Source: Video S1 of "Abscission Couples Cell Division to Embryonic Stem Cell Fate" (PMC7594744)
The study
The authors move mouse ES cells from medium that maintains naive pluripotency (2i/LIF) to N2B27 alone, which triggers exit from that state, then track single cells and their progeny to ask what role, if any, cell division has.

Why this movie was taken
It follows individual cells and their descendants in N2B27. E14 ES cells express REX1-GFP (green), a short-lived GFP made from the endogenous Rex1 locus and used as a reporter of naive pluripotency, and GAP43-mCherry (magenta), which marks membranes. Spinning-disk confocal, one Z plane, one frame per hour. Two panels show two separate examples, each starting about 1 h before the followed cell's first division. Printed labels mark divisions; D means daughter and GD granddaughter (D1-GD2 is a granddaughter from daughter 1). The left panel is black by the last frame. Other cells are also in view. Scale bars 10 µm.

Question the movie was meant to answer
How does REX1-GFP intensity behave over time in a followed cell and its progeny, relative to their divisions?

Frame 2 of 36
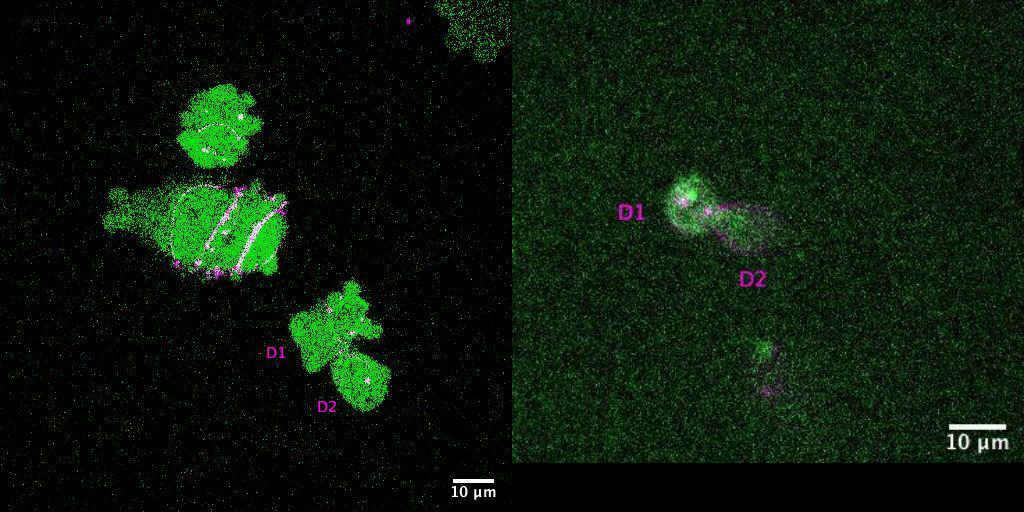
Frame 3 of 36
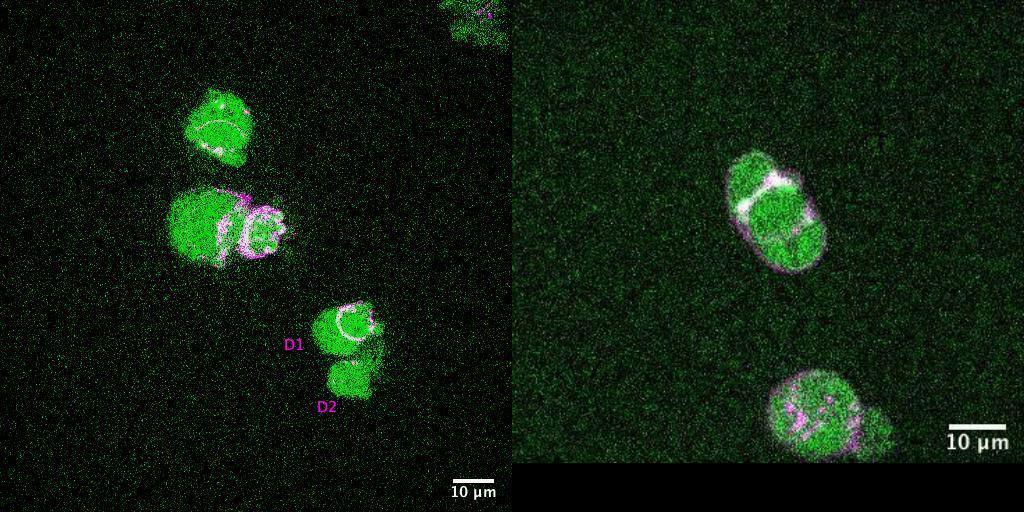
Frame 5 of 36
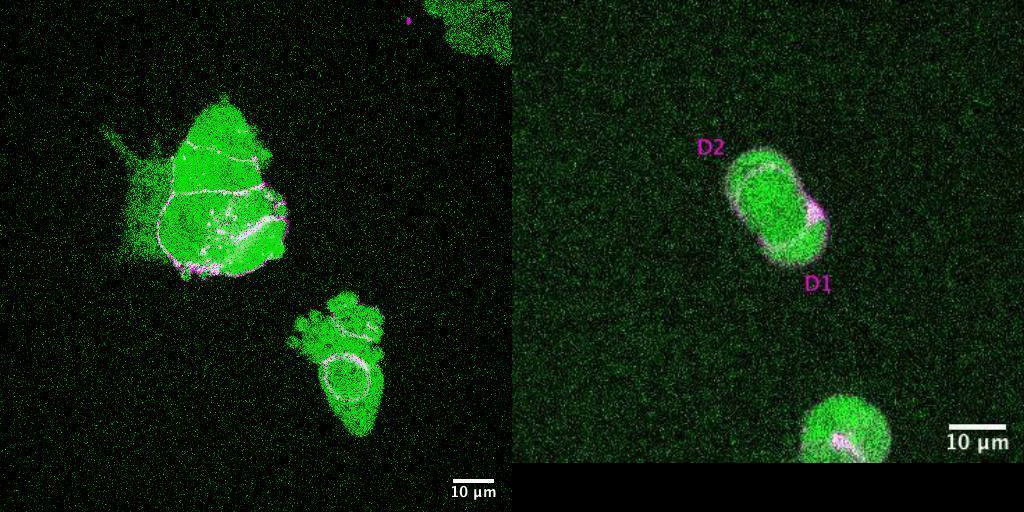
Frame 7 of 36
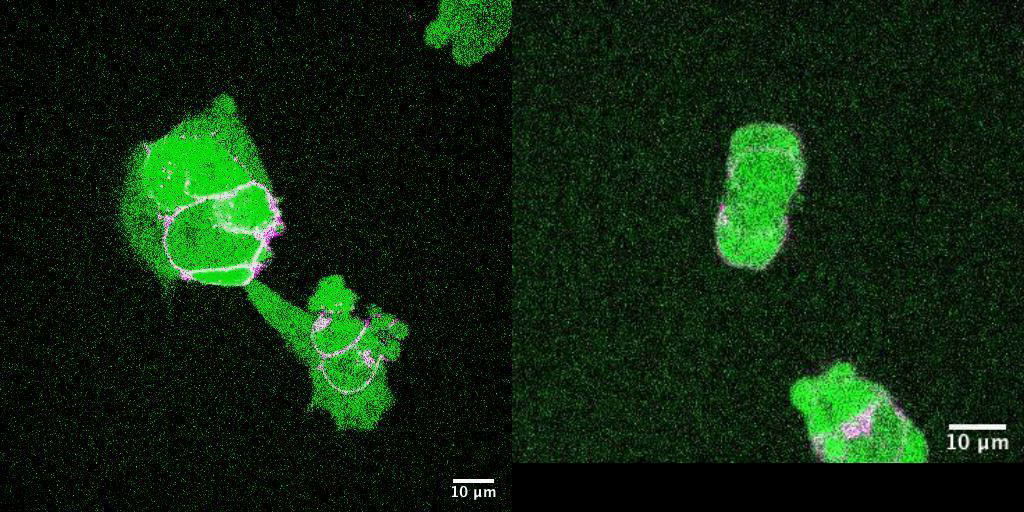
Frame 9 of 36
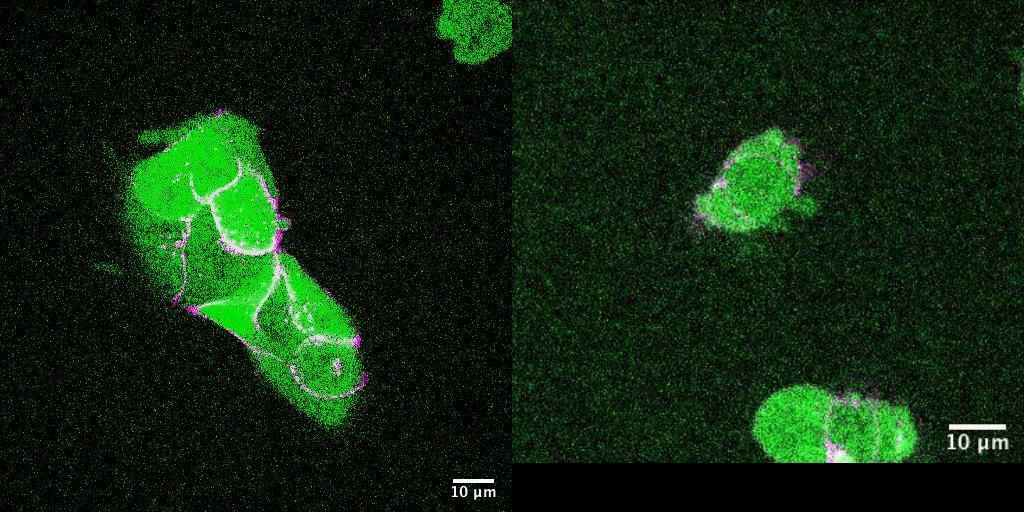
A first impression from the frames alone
REX1-GFP falls after a long delay inside interphase, with no step at any labelled mitosis. Seen: daughters of the first division stay as bright as or brighter than their mothers for hours. The left group then dims over about frames 14-20 with no second division marked. On the right, D1 dims before its division label (frame 24) and D2 before its own (frame 30), and the newborn granddaughters are no dimmer than their mothers just before. Inference: mitosis is not the immediate switch. Because both lineages lose signal only after a completed division, a slower post-mitotic event such as abscission, sister separation or G1 passage could still permit exit. The roughly half-day or longer lag is not explained by the lifetime of a short-lived GFP alone.

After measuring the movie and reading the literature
Pluripotency reporter mostly fades without a mitotic step
At the three cell divisions that could be measured cleanly, the green reporter of the naive stem-cell state did not drop sharply as the cell divided; the source paper already plots this gradual fade, and this movie cannot say what starts it or how many hours it takes.

What this movie cannot test comes first. It has no bridge or cell-cycle marker, one plane and few cells, so neither abscission, G1 nor a withdrawal clock can be tested in it.

Does the naive-state reporter fall as a cell passes through mitosis? Of four labelled divisions, two are cleanly measurable, and neither shows a marked step: daughter/mother ratios are 1.10 and 1.19 for right D1, 0.90 and 0.99 for right D2. One division in Video S6 gives 1.00 and 1.06, and one daughter there is still bright 34 frames later. The same measurement detects a halving elsewhere (0.53), but 10-15% steps are not excluded. Left division 1 shows such a fall (0.88 and 0.85), with an altered display and a duplicated frame; right division 1 is unusable.

Other parts of the description weaken. Left daughters are not brighter than their mother. The left cells as a whole fade mainly over frames 14-20, but followed D2 dims from about frame 6. Both right daughters dim before their division labels, D1 by half in one frame. That goes against a purely gradual fall, yet D2 first nearly doubles and D1-GD2 rebounds 1.43-fold, as rounding, spreading and overlap would produce. Left frames 2 and 4 are the same image. Bright debris argues against bleaching.

The lag is not secure in hours. Video S6's legend says hourly, yet every fourth frame matches hourly panels of Figure 7F. For Video S1, hourly frames imply 23 and 29 h cycles, against 12 h in Figure 1D.

The paper already reports the core. Figures 1B and 1D plot smooth decline after division, Figure S1H shows no lasting change at naive divisions, Figure 2C includes exits between divisions, and abscission is the paper's thesis.

A withdrawal clock is a weaker rival. Kalkan and colleagues found loss largely independent of starting phase, and my simulation of independent exit gives median r2 of 0.37-0.74 when the latest division is chosen as in Figure 1E. Against it, the paper's shuffle gives lower values, and in Figure S6B the sister without the midbody fades from about 7 h while its sister holds to about 22 h.

Verdict: no marked step at three of three cleanly measured divisions; the length of the lag and true pre-division loss are unproved. Already in the source paper and of low interest.

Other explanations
1) Post-division permission (abscission, midbody release, G1), not exclusive of the best reading; about 50% as a contributor. For: paper's perturbations (Figure 7; Figures S4-S5 by legend). Figure S6B is strong: after ablation the sister without the midbody falls from about 7 h while the sister keeping it stays flat to about 22 h. RO-3306 cells stay brighter at 40 h (Figure S1B). Against: pre-label dimming in 2 of 2 right daughters does not favour it. Untested in Video S1.

2) Withdrawal clock alone; about 20%. For: the left cell area fades together; Kalkan 2017 finds Rex1 loss largely independent of starting cell-cycle phase; my simulation with exit independent of division, choosing the division as in Figure 1E, gives median r2 0.37-0.74, with r2 of 0.73 or more in 0-58% of runs depending on assumed spread and cycle length. Against: the paper's shuffle gives lower values (Figure S1I), and the sister difference in Figure S6B.

3) Optical artefact (focus, flattening, overlap, display). About 10% for the main loss; about 65% for the pre-division dimming. For: f11 dip, D2 rise, GD2 rebound, left f20 mCherry fall. Against: dark cells beside bright debris and persistent membranes.

4) GFP lifetime alone; about 10%. Half-life is just under 2 h; without reliable frame times the delay cannot be compared with it.

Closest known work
- PMC7594744 (source, opened): nearest. Same movie, same gradual traces, same abscission idea with perturbations. It says loss is "shortly after" division.
- PMC5399622 (Kalkan 2017, passages opened): nearest other paper. Same Rex1-GFPd2 reporter, asynchronous loss, half-life just under 2 h, kinetics largely independent of initial cell-cycle phase. Differs: sorted populations, not lineages.
- PMC5833898 (passages opened): tracked sister ES cells with Nanog-GFP, a long-lived reporter; sisters no more alike in Nanog-GFP than non-sisters in differentiation medium.
- PMC5511111 (search result only).
- Strawbridge 2020 and Waisman 2017, cited by the source, not found in my searches and not read.
Left as new: no biological result; only the movie defects and the caution about choosing the latest division.

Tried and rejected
- Repeated-frame test: only left 2 = 4 in the main movie; no near-duplicate adjacent frames in Video S6.
- ROI-placement test with a large fall as positive control: no halving at division, but 10-15% steps not excluded.
- Bleaching as full explanation: rejected by bright debris.
- Pre-label dimming as true exit: not accepted (D2 rise, GD2 rebound).
- Frames to hours: abandoned because of the legend conflict.
- Right division 1 and right D1 over f9-16: not measurable.
- Sister divergence D1-GD1 against D1-GD2 (28 against 113 at f28): identity too uncertain to claim.

